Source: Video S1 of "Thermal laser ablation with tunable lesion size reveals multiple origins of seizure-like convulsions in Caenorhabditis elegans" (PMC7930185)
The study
The authors built an infrared laser system that makes heat lesions of adjustable size in the roundworm C. elegans. They used it to cut the ventral and/or dorsal nerve cord in acr-2(gf) mutants, which carry a gain-of-function mutation in an acetylcholine receptor and have seizure-like convulsions, to ask where these begin.

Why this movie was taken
It shows the mutant with no lesions, for comparison with lesioned worms. A single adult of strain YX200 (acr-2(n2420)) moves freely on an unseeded plate. Red fluorescence, shown in grey, is wCherry in a subset of ventral cord motor neurons (Pacr-2::wCherry); it also makes body deformations easier to score. The strain carries the opsin NpHR in muscle, non-functional here because no retinal was supplied. Single panel, recorded at 10 frames per second at about 10X and played at 1.5 times the original rate; field of view about 1 mm x 1.5 mm. The printed clock runs from 0.1 to 36.1 s. A letter at the top is the authors' scoring annotation.

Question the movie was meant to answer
How does an unlesioned acr-2(gf) worm move and change its body shape over time, and if convulsions occur, when and in which part of the body?

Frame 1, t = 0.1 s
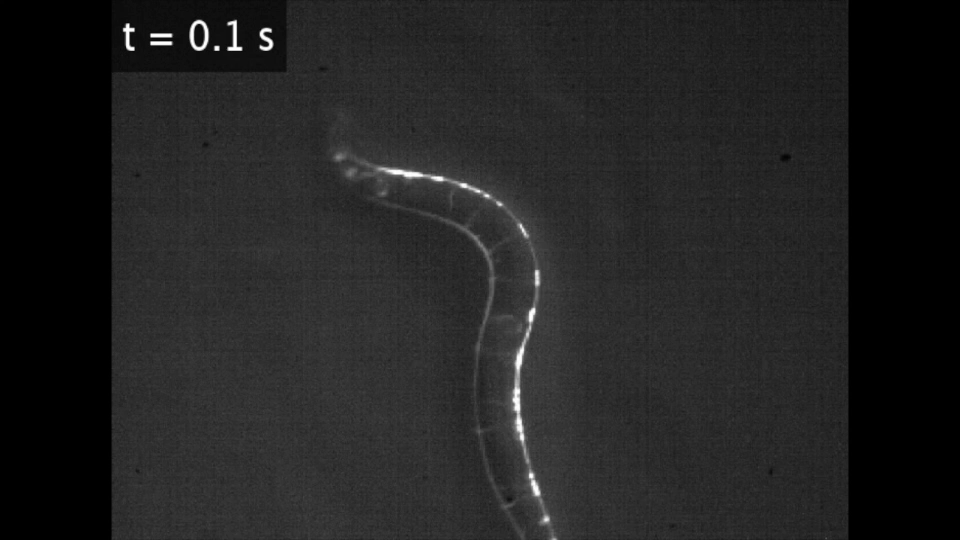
The ventral cord motor circuit is at rest or driving ordinary undulation here, with no sign of a convulsion. wCherry labels acr-2-expressing motor neurons, known from other work to be mainly the cholinergic A and B classes. Their cell bodies form the bright beads along the ventral cord. The thinner, smoother line opposite is the dorsal cord, joined to it by fine commissures, the axons that carry output from ventral cell bodies to dorsal muscle.

In wild-type worms, cholinergic neurons contract muscle on one side while GABAergic neurons relax the other, so bends alternate and travel along the body. The acr-2(gf) receptor over-excites the cholinergic neurons, and inhibition is also reduced in this mutant, so dorsal and ventral muscles can contract together and shorten the worm. With both cords intact, this animal gives the baseline for asking where such episodes begin.

At this moment the two sides still oppose each other: behind the probable head, marked by a few dim cells, the body curves with the ventral cord on the outside, so dorsal muscle is shorter there, and the curve reverses at mid-body. The cords are smooth and no score is printed. The tail lies out of view, and one frame cannot show whether the worm is crawling or in which direction.

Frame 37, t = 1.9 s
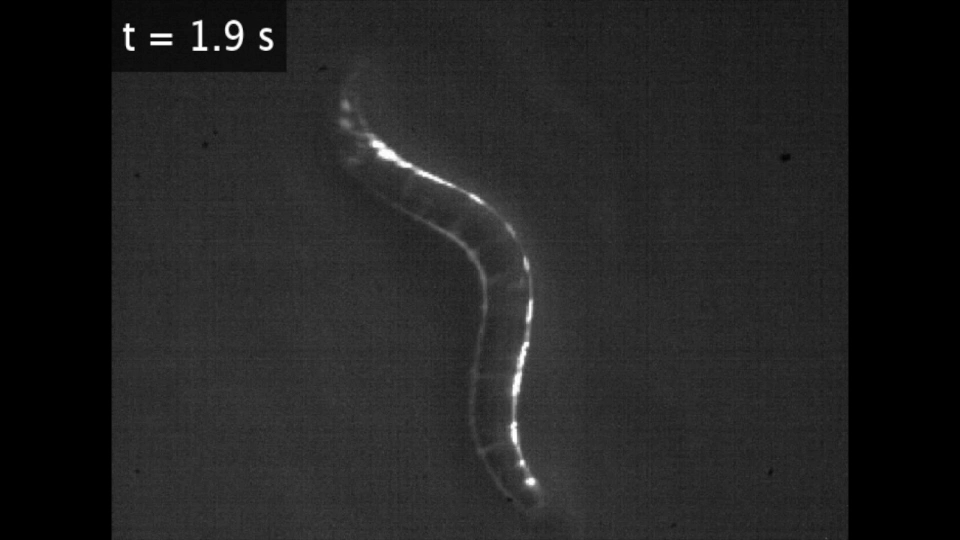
The motor circuit first drives ordinary forward crawling, then muscle on both sides appears to contract together, probably the start of a convulsion. Until about 1.6 s the animal advances slowly: the head swings toward its ventral side while mid-body neurons slide headward through the existing bends. This settles the direction of travel left open in my first note.

In the last 0.3 s the body shortens. The tail region is pulled quickly toward the head and into view, yet the head gains almost no ground. Labelled neurons shift progressively more toward the tail, so the trunk is compressed rather than carried forward. The bends do not deepen to explain this, and the mid-body bend even looks shallower.

Simultaneous dorsal and ventral contraction fits excess cholinergic drive with weak opposing inhibition. wCherry marks neurons, not their activity, so the origin remains unknown; the large tail displacement could simply reflect accumulated shortening further forward. The authors have not printed a score yet.

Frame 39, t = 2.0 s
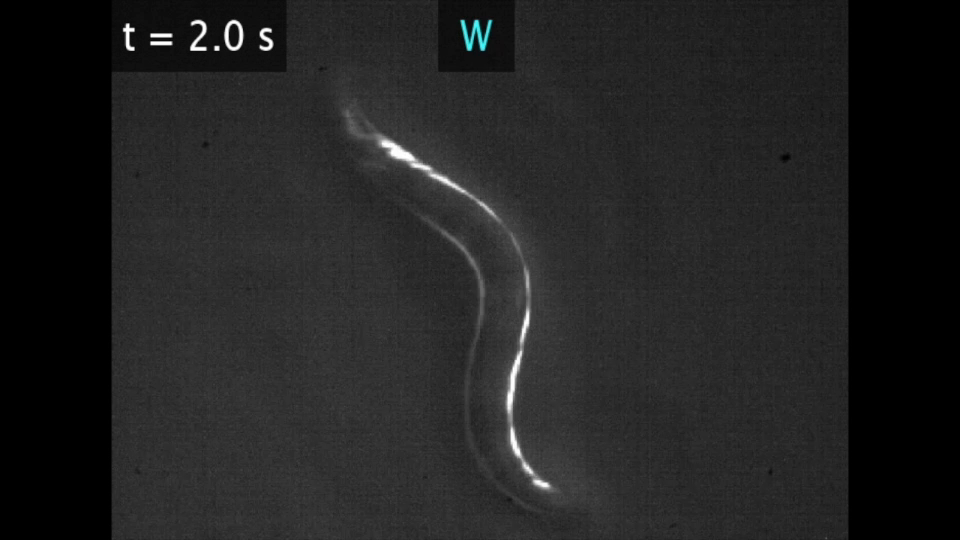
The trunk now jerks tailward, and the authors print their first score, "W", their code for a whole-body convulsion, which supports my reading that one was beginning. Neurons just behind the head shift tailward about twice as far in 0.1 s as those near the tail. The head retracts too, while the tail, pulled headward moments ago, is pushed back out. The ventral cord between the neck and tail neurons loses only another 2% or so and the trunk midline less than 1%, so this step shows displacement more than further shortening.

The movement is mostly lengthwise: cell bodies smear into streaks along the ventral cord and commissures blur out, so their disappearance is not a loss of wCherry. The bends keep nearly the same shape, with no sign of one side winning.

Such a jerk probably combines strong excitation of muscle on both sides with uneven tension or grip along the body. A brief reversal could also move every neuron tailward, and this step alone cannot locate the origin.

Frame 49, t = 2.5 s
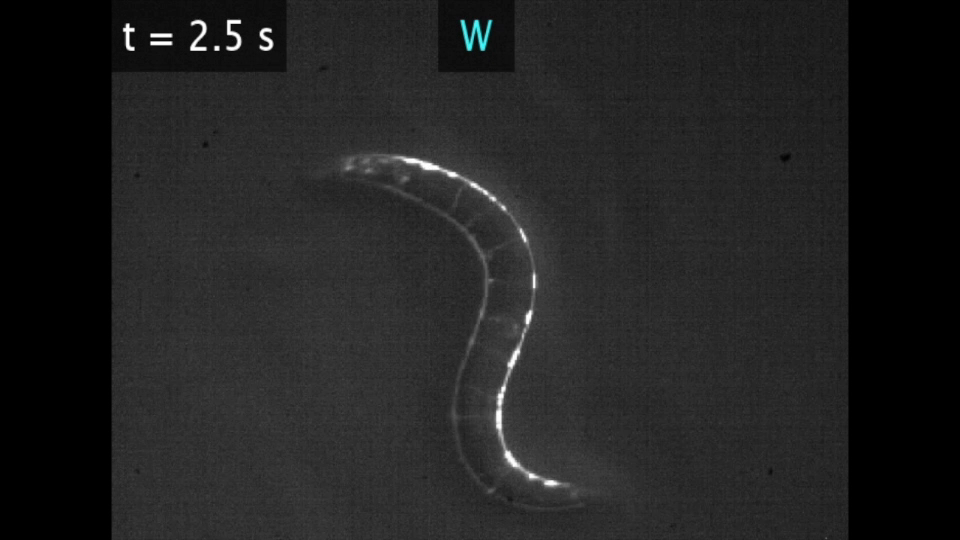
The convulsive shortening runs on until about 2.2 s, mostly on the ventral side, and then the animal settles into a nearly motionless, more bent posture. At 2.1 s the neck neurons are still moving tailward. By 2.3 s the cell bodies and commissures are resolved again, and after that only the head keeps curling slowly toward the dorsal side.

The neck neurons end up clearly tailward of where they started, while the tail neurons barely move. The ventral cord between them shortens by about another 5% while the dorsal side hardly changes, and deeper bends absorb the rest of the neck's displacement. The trunk midline is now about 10% shorter than before the episode, the ventral side about 14% and the dorsal side about 5%. The anterior bend has dorsal muscle more strongly contracted, and the posterior bend the ventral muscle, so drive to the two sides is no longer balanced locally.

The trunk does not visibly re-extend, so muscle on both sides probably still holds tension, although the worm may also be pausing after a brief backward movement. The persisting "W" could mark either a continuing episode or one just scored, and it gives no origin.

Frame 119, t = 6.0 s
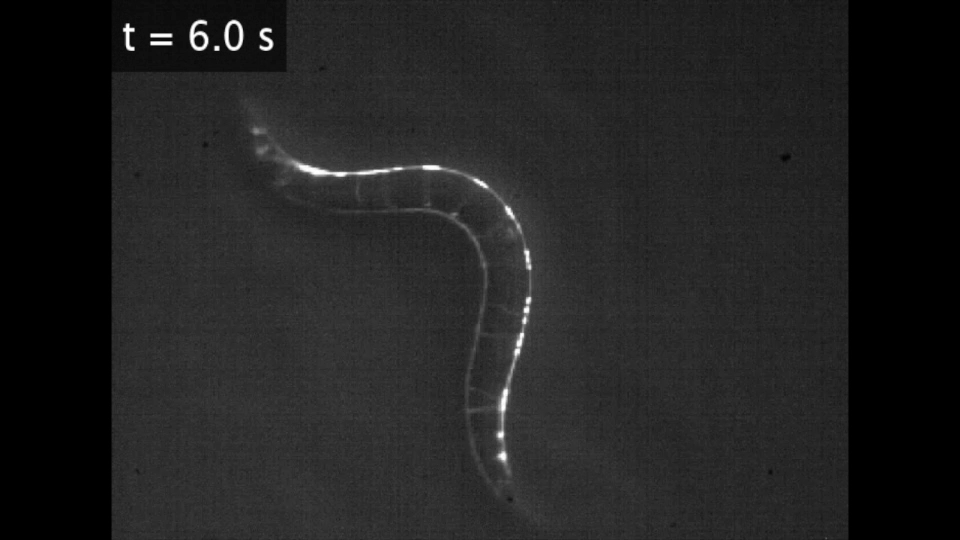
The circuit has returned to alternating drive, and the worm slowly resumes forward crawling. Neurons and commissures along the trunk slide headward through the existing bends, already by 3.1 s, and fastest after 5.4 s. The "W" disappears at 3.6 s, more than a second after the jerk stopped and while the trunk is still short, so the label follows neither the jerk nor the recovery.

The head's dorsal curl relaxes, then reverses into a clear ventral bend by 6.0 s, starting a new half-wave. In the trunk, the dorsal bend stays nearly fixed on the agar while the body passes through it, and the tail is drawn in and straightens. Forward crawling is known from other work to rely mainly on B-class motor neurons.

Neck and mid-body neurons advance by similar amounts, but the rearmost ones only a little over half as far. The trunk is therefore re-extending: its midline is about 6% short at 3.3 s, 3% at 4.2 s and almost restored by 6.0 s. Residual tension on both sides thus seems to take some four seconds to fade. The excitability defect persists, so another episode remains possible; what ended this one cannot be seen with wCherry.

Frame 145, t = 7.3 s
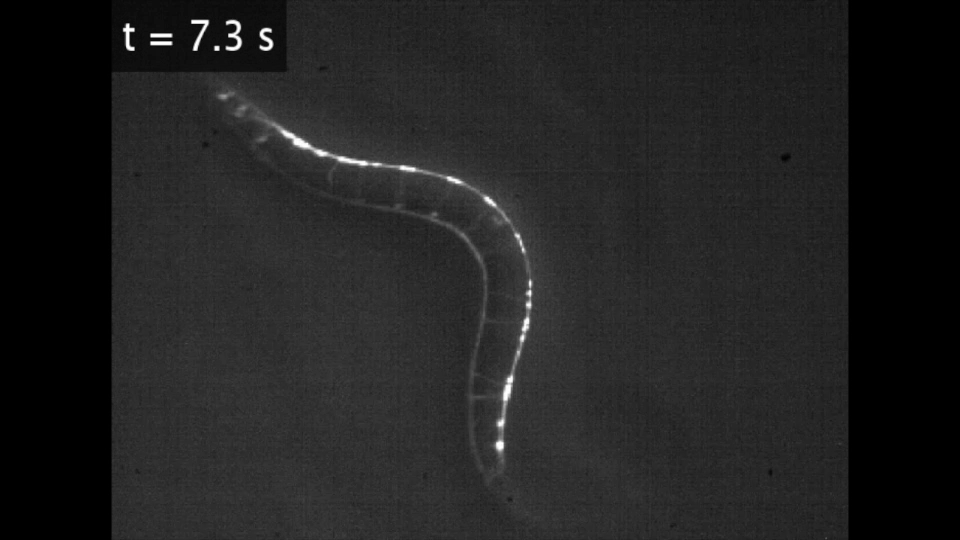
The circuit keeps driving slow, smooth forward crawling with no new convulsion, and the trunk probably continues to re-extend. Dorsal and ventral muscle still oppose each other. Where the trunk leaves the dorsal bend toward the head, neighbouring processes on the dorsal cord spread apart while labelled cell bodies on the ventral cord draw closer, so that dorsal muscle lengthens as its ventral partner shortens. A convulsion should instead shorten both sides together.

The mid-body bend stays nearly fixed on the agar while neurons and commissures slide through it. The head's ventral bend flattens and the head reaches forward.

Displacement falls steadily toward the tail: the head advances several times farther than the rearmost labelled neurons. Straightening of the anterior bends explains much of this, but the gradient along the trunk also fits residual tension being released on both sides. With no score printed and no jerk, the acr-2(gf) defect still permits coordinated crawling between episodes.

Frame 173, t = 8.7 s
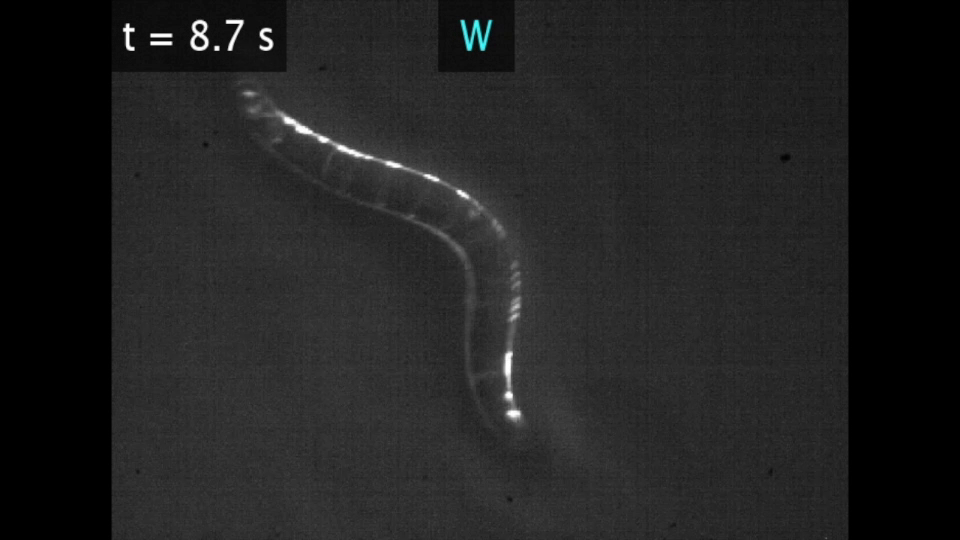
A second convulsion interrupts crawling, and this time muscle on both sides clearly shortens together. Forward drive carries tail and neck forward together until about 8.0 s while the anterior trunk straightens, and then the neurons hardly move until 8.3 s. From 8.4 s the rear neurons are drawn headward, and by 8.5 s the head is being pulled tailward. A reversal would move both ends the same way, so this converging motion argues for compression of the body.

Between 8.4 and 8.5 s the headward displacement falls smoothly from tail to neck, so the whole labelled trunk shortens within the same 0.1 s rather than one region first. By 8.7 s ventral landmarks in the anterior trunk are about 12% closer, and those on the dorsal cord converge by a similar amount, without deeper bends to account for it. This fits over-excited cholinergic neurons driving both sides with too little opposing inhibition, though wCherry does not report their firing.

No origin can be resolved at this frame rate, consistent with the "W" printed from 8.3 s. The balance is imperfect: mid-body neurons smear sideways as the posterior trunk swings, and the tail tips ventrally, probably from uneven tension or grip.

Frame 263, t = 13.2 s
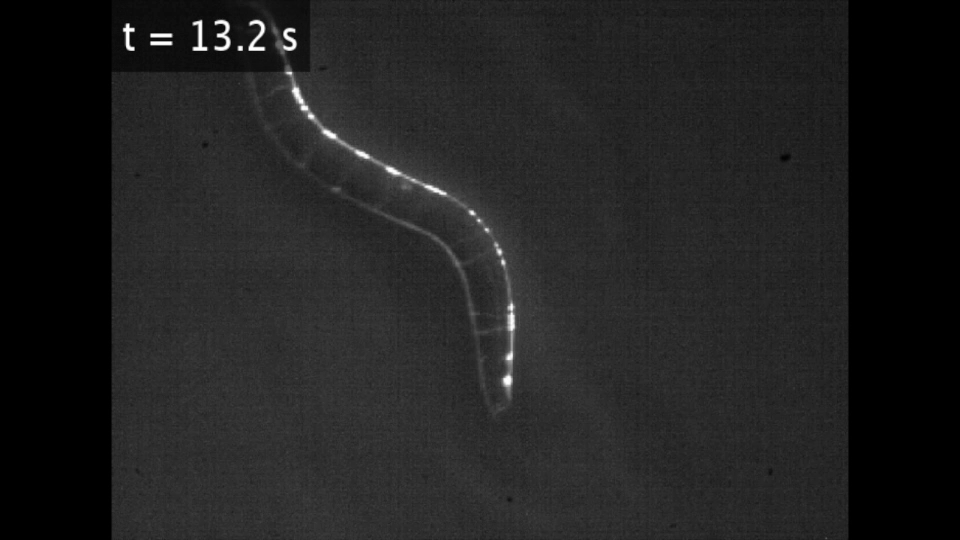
The second convulsion ends by itself, and alternating forward drive returns. By 9.5 s the converged body has rebounded tailward: trunk neurons shift back, the tail is pushed out again, and the head curls ventrally. Ventral cell bodies at the dorsal bend spread apart by roughly 15% while dorsal landmarks stay close, so one-sided bending is back there. The trunk as a whole is still short, however: the midline of its rear half is about 9% short at 9.1 s and 6% at 9.5 s. The first episode also ended in a tailward shift and deeper bends; a brief reversal could contribute.

Between 9.5 and 10.9 s the neck neurons advance while the rearmost ones barely move, and the trunk re-extends as shared tension fades. It is about 3% short at 10.9 s and back to full length by 12.4 s, nearly four seconds after the convulsion began. The tail follows only later, its ventral bend straightening as crawling draws it forward. The ventral cell bodies then crowd together on leaving the dorsal bend as dorsal landmarks separate, showing restored opposition between the sides.

The "W" goes at 10.3 s, before full crawling resumes. The head leaves view, so its later swings cannot be followed.

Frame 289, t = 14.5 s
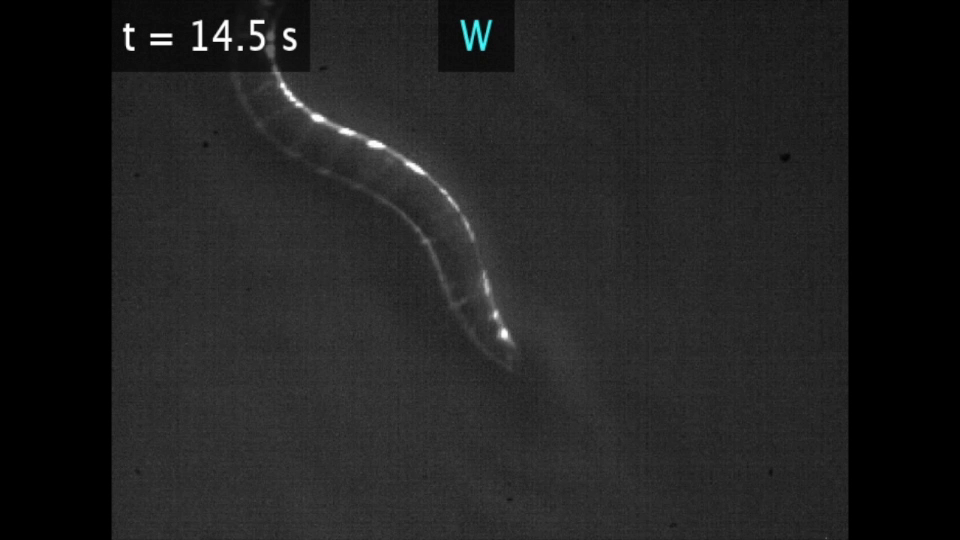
A third convulsion interrupts slow forward crawling, about six seconds after the second, as those two were spaced. The repeat suggests a circuit that discharges, recovers and crosses threshold again, though three episodes are few and wCherry does not report firing.

Until 13.9 s neurons only creep headward. By 14.1 s mid-body and tail neurons shift headward abruptly, about twice as far as those nearer the head. Up to 14.3 s the tail keeps coming while the most anterior neurons in view nearly stop, so the body is compressed, unlike a crawling step. Displacement falls evenly from tail to neck, so the shortening is spread along the trunk. By 14.5 s ventral cell bodies in the trunk have closed up by roughly 10%, and the dorsal side by about as much, again fitting co-contraction.

Earlier tail motion need not mean a posterior origin: shortening further forward would drag the tail too, and the authors score "W". Near the tail the ventral side shortens more and the tail tips ventrally, as in the second episode, so dorsal-ventral balance is repeatedly imperfect there.

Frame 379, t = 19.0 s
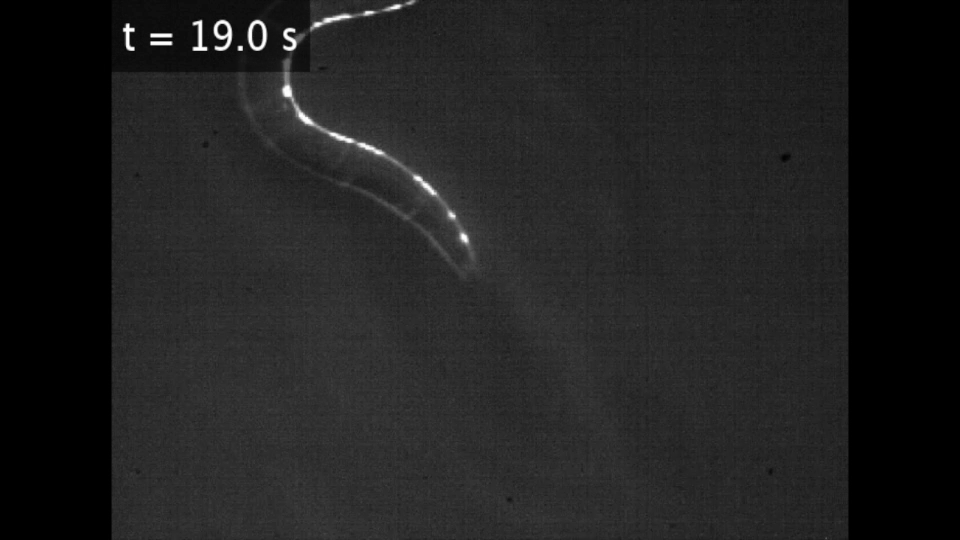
The third convulsion gives way to coordinated forward crawling, and the release of co-contraction shows directly. Until about 14.8 s the whole trunk slips tailward, as it did after the first two, so a brief reversal could contribute. From then on it slides headward again and lengthens as it goes. By 15.3 s ventral cells along the labelled trunk have spread apart by about 5%, and the dorsal side has lengthened by at least 3%; both sides lengthen together, although the posterior dorsal bend sharpens. The midline has regained about two-thirds of the 9% it lost.

The tail advances fastest between 16.0 and 16.7 s and more slowly afterwards, so forward drive is back. The "W" is printed for exactly 2 s, as in the second episode, so it seems to mark an onset for a fixed time and cannot be used to measure how long a convulsion lasts.

The anterior trunk comes back into view in a deep ventral bend, where ventral muscle dominates, while the rear trunk keeps a dorsal bend. This restored opposition suggests that alternating drive recovers, but wCherry cannot reveal what ended the discharge. No fourth convulsion is visible by 19.0 s.

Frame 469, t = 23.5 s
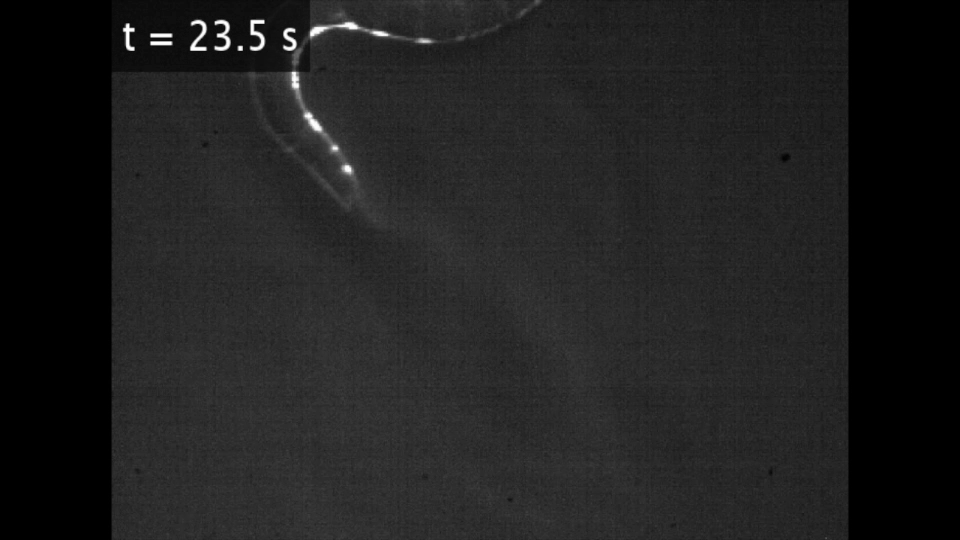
A fourth convulsion interrupts crawling from about 19.1 s, five seconds after the third. This extends the repeating pattern, with the "W", printed at 19.5 s, again giving no single site of origin. The tail jumps headward first. In the rear trunk, ventral cell bodies close up by roughly 10% and dorsal landmarks by slightly less, fitting co-contraction. The plate is not moving, yet the neck reappears in a tight ventral curl, so it has retracted too. The last ventral cells converge most and the tail's dorsal bend straightens, repeating the ventral bias of earlier episodes.

The rear trunk slips tailward until about 19.8 s and then re-extends; by 20.5 s the ventral cells have respaced. Forward drive returns from then, with tail neurons clearly sliding headward by 21.3 s.

The anterior trunk then forms a new dorsal bend ahead of the ventral one, showing restored alternation. Around 22.0–22.7 s the tail advances while the neck stalls. The deepening ventral bend probably absorbs the difference, though weak unscored shortening is possible.

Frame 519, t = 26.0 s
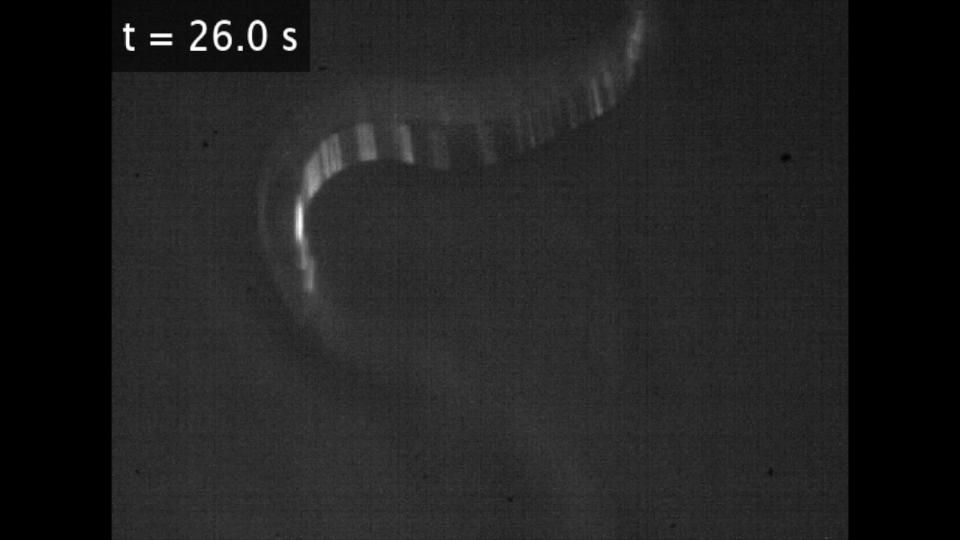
The motor circuit keeps up slow, alternating forward drive, and no fifth convulsion shows. Until 25.1 s trunk neurons creep headward and tail neurons follow by less. Toward the tail, ventral cell bodies draw about 10% closer while the dorsal cord opposite lengthens slightly. Ventral muscle therefore shortens as dorsal muscle stretches, so a ventral bend is passing into the tail, unlike co-contraction.

The large jumps from 25.3 s are the plate being moved to recentre the worm: the background shifts with the animal, first carrying all but its tail out of view and then bringing it back, and every cell body smears in the same direction whatever the local body orientation. The bends survive. The newly visible anterior trunk holds a dorsal bend ahead of the ventral one, so opposition between the sides persists.

Episodes have come about 5–6 s apart, so another would be due about now. No score is printed, but the smear could hide weak shortening.

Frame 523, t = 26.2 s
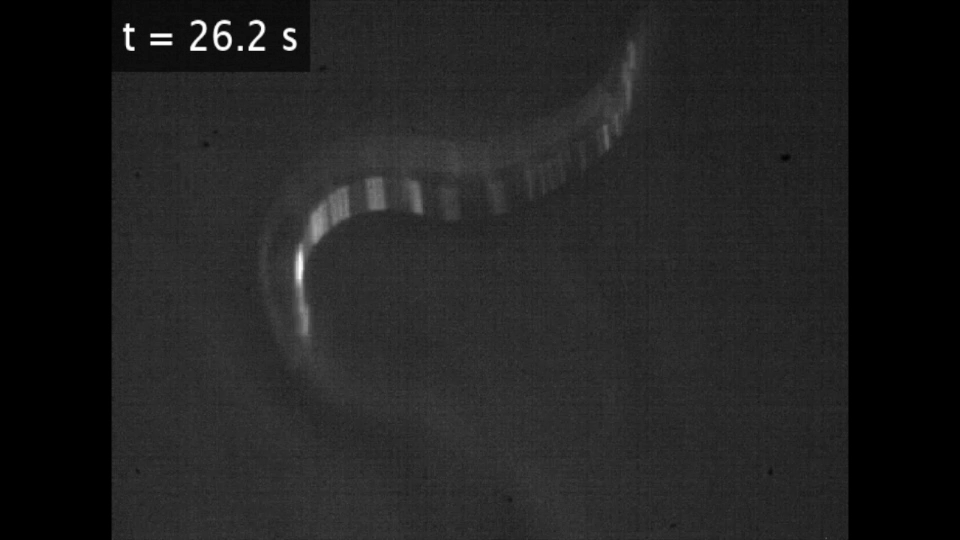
The circuit appears to keep driving slow forward crawling, with no fifth convulsion. The whole animal is displaced broadside with its bends intact, along with the faint trail that is probably its track on the agar. This supports my reading that the plate is being moved, because muscle could not shift worm and track together.

Midway through, the cell bodies and commissures resolve, and the spacing of ventral cells in the mid-trunk stays the same to within a few percent. The two ends show no convergence like that in earlier episodes, although smearing still limits detection of weak shortening. The ventral bend toward the tail and the dorsal bend ahead of it both persist, so the sides still oppose each other.

Beyond the shared displacement, neurons seem to slide slightly headward through these bends, fitting continued forward drive. No score is printed almost 7 s after the fourth episode began, so this interval is already beyond the earlier spacing of about 5–6 s.

